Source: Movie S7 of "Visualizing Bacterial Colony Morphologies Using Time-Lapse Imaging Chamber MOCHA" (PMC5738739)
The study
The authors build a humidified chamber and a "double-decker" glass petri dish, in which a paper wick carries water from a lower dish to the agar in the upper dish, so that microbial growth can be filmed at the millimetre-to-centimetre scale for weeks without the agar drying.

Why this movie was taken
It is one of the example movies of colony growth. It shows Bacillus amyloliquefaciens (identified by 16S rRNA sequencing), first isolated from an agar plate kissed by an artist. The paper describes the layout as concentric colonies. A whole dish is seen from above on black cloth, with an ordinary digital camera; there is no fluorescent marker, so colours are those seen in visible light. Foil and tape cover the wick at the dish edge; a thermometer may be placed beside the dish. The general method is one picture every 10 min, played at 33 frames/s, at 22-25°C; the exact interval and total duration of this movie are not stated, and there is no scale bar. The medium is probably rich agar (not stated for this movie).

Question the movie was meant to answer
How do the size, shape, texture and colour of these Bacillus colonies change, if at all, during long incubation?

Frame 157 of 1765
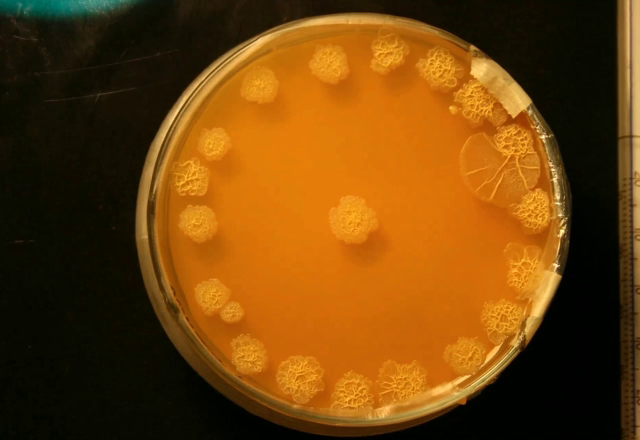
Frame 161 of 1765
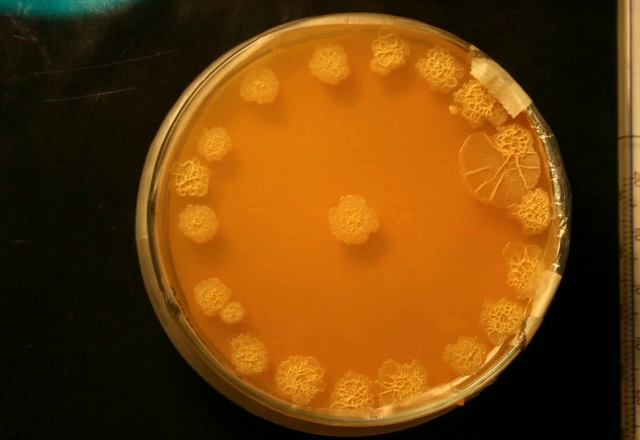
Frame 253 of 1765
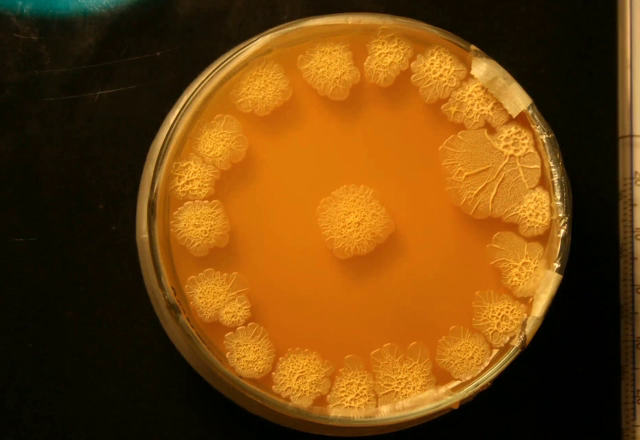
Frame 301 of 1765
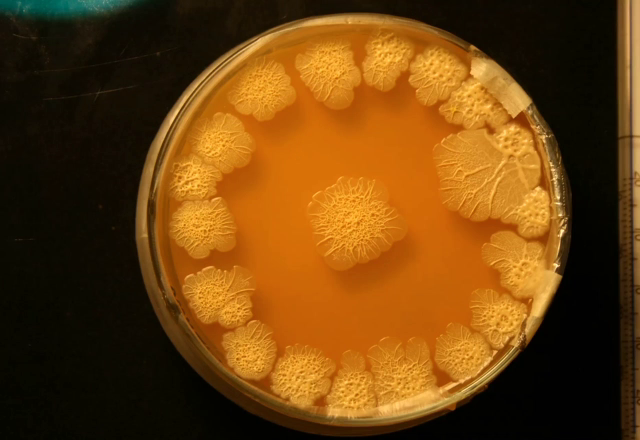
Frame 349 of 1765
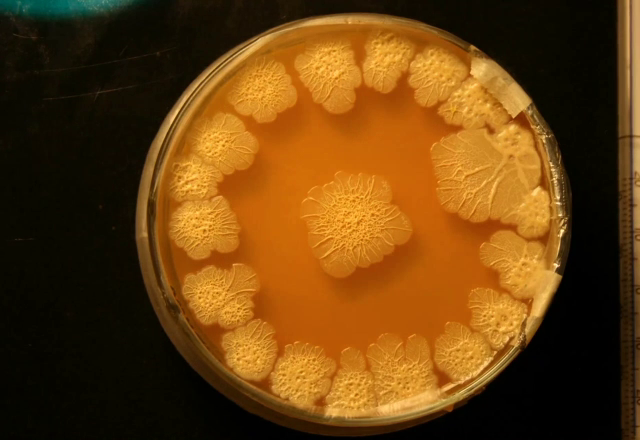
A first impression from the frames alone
Late tinted patches mark the founding sites of the colonies, not just 'older interiors'. Frames: allowing for the small view change near frame 725, the late patches lie on or very close to the frame 51 founders in the central, upper, upper-left, left, lower-left, bottom and wick-side colonies. The third upper colony and the fringe-bearing bottom colony are offset by a small fraction of a colony width. The match holds even where growth was lopsided, with the patch staying near the dish wall rather than at the sheet's final middle. Inference: the founding spot keeps a memory for days (oldest or densest cells, earliest lysis, deposited inoculum material, or an agar scratch that holds fluid) that is revealed only after spreading stops. The notes link patches to age but do not make this one-to-one match.

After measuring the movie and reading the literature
Red patches appear near where colonies began
On one dish filmed for about five weeks, 18 of 19 Bacillus colonies developed small red patches, with the strongest red spot in the first-grown fifth of the colony in 15 of those 18, but one founder and one later satellite colony stayed unreddened and one strong patch lies away from any founding spot.

The tests that would establish a 'memory' of the founding spot - sham scratches, washed cells, no-touch drops, a second dish - cannot be run on this movie. A null matched for distance from the dish wall gave only weak support (combined p 0.047, 0 of 10 colonies individually), and the first patch filter gave no significant founder preference (7 of 10, p=0.23).

With those limits, the patches are real and mostly lie in early-grown parts. I registered the movie, including a 2.6% change of view near frame 724, and compared 19 founders at frames 40-46 with redness at frame 1756. A red peak is found in 18 of 19 colonies; the strongest is nearer the founder than the geometric centre in 13 of 18 (p=0.027) and in the first-colonised fifth in 15 of 18. Relaxed masks give 14 of 16, and 11 of 11 lopsided colonies outside the fan; leaving out four masks with edge leakage, 10 of 12 and 7 of 7. A shared 5 px offset may be registration error. The match is to the young colony, not to a point, and in the central colony the patch fits the colony centre better than the founder (0.3 against 5.6 px).

The one-to-one claim fails. Founder L2 has no red peak; a satellite that began near frame 52-64 shows none; and the strongest patch in the fan colony is 27 px from its founder, near where the flat fan began by eye. One fan cannot show that a later sheet's origin acts as a founder.

'Not just older interiors' is half supported: founders differ from geometric centres, but they are also the oldest places, so age, thickness and deposited inoculum remain inseparable. A fixed age clock does not fit: in the centre the lag to redness rises from about 700 to over 1,200 frames, though not monotonically, and ring colonies present by frame 52 redden from frame 712 to 1600.

The paper already reports and shows a red centre. What is left as new is the mapping to early growth, the fan patch and the exceptions, on one dish. The nearest other opened work, on pulcherrimin in B. subtilis biofilms, offers a pigment candidate that was not tested here. The four other movies opened end at about a week or less, before the red stage. Colour appearing first in an old colony core is, by inference, an unsurprising outcome, so I score it modestly.

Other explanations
1. Inoculum memory (deposited material, dense inoculum, scratch), ~15%. For: the founder match. Against: R1's main patch 27 px from its founder; L2 without a patch. Needs sham scratches and washed cells, cannot be run.
2. Position in the dish, wall or thickness, ~15% as cause of location. Ring founders are wall-side, so it is confounded; the wall-matched test barely separates them (combined p 0.047, 0 of 10 individually). The central colony is not explained by a wall. Onsets are mostly later at left and bottom (L1 excepted), so position may set timing.
3. Wrinkle pockets or ridge hubs, ~7%. Petal-shaped groups and lines converging near R1's patch suggest it by eye; redness against frame-112 ridges was no better than rotated controls in R1, R2, R4, T5. That test had no positive control, so it does not exclude the rival.
4. Red mutants or contaminants, ~3%. The paper notes contamination, usually fungal, after 1-2 weeks. Against: 15 of 18 strongest peaks in the oldest fifth. No isolate was tested.
5. Optical artefact: unlikely for the main patches (excess up to 1.07 log units, and the centre reddens before the frame-724 view change), but edge and gap pixels contaminate some wick-side masks, and agar near the wick darkens.

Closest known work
PMC5738739 (opened) is nearest: the same movie, with the red centre reported. Left as new: the counts against founder, centroid and colonisation order, the second patch in the fan colony, and the unreddened exceptions.
PMC6613138 (opened, passages): B. subtilis secretes brown pulcherrimin into agar under and around the biofilm, linked to growth arrest; yvmC reporter essentially uniform apart from a zone of inactivity. Same: an iron pigment in a Bacillus colony. Differs: days rather than weeks, no late founder-site patch.
PMC10356805 (opened, passages): reddish iron-bound pulcherrimin, antioxidant in mature B. subtilis biofilms; no founder pattern in the passages read.
PMC12141842 (opened, passages): B. amyloliquefaciens rough and smooth morphotypes over days; no late red centre in the passages read.
PMC9751376, PMC13343845 (search abstracts only, not opened): red pulcherrimin-producing strain; lysis toxins in colony biofilms.

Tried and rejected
First patch filter dropped patches touching neighbours: 10 colonies, 7 closer to founder, p=0.23. The relaxed filter giving 16 was chosen after seeing this, so the peak measure (13/18, p=0.027) is the safer figure. One run returned no output. A single fixed delay from colonisation to redness does not fit the centre. Ridge-redness correlation found nothing, without a positive control. The wall-matched test was not repeated on the 16 masks. Distance of R1's patch from the fan's start was judged by eye, not measured. 8 literature searches (titles and abstracts) found no earlier founder-site report.

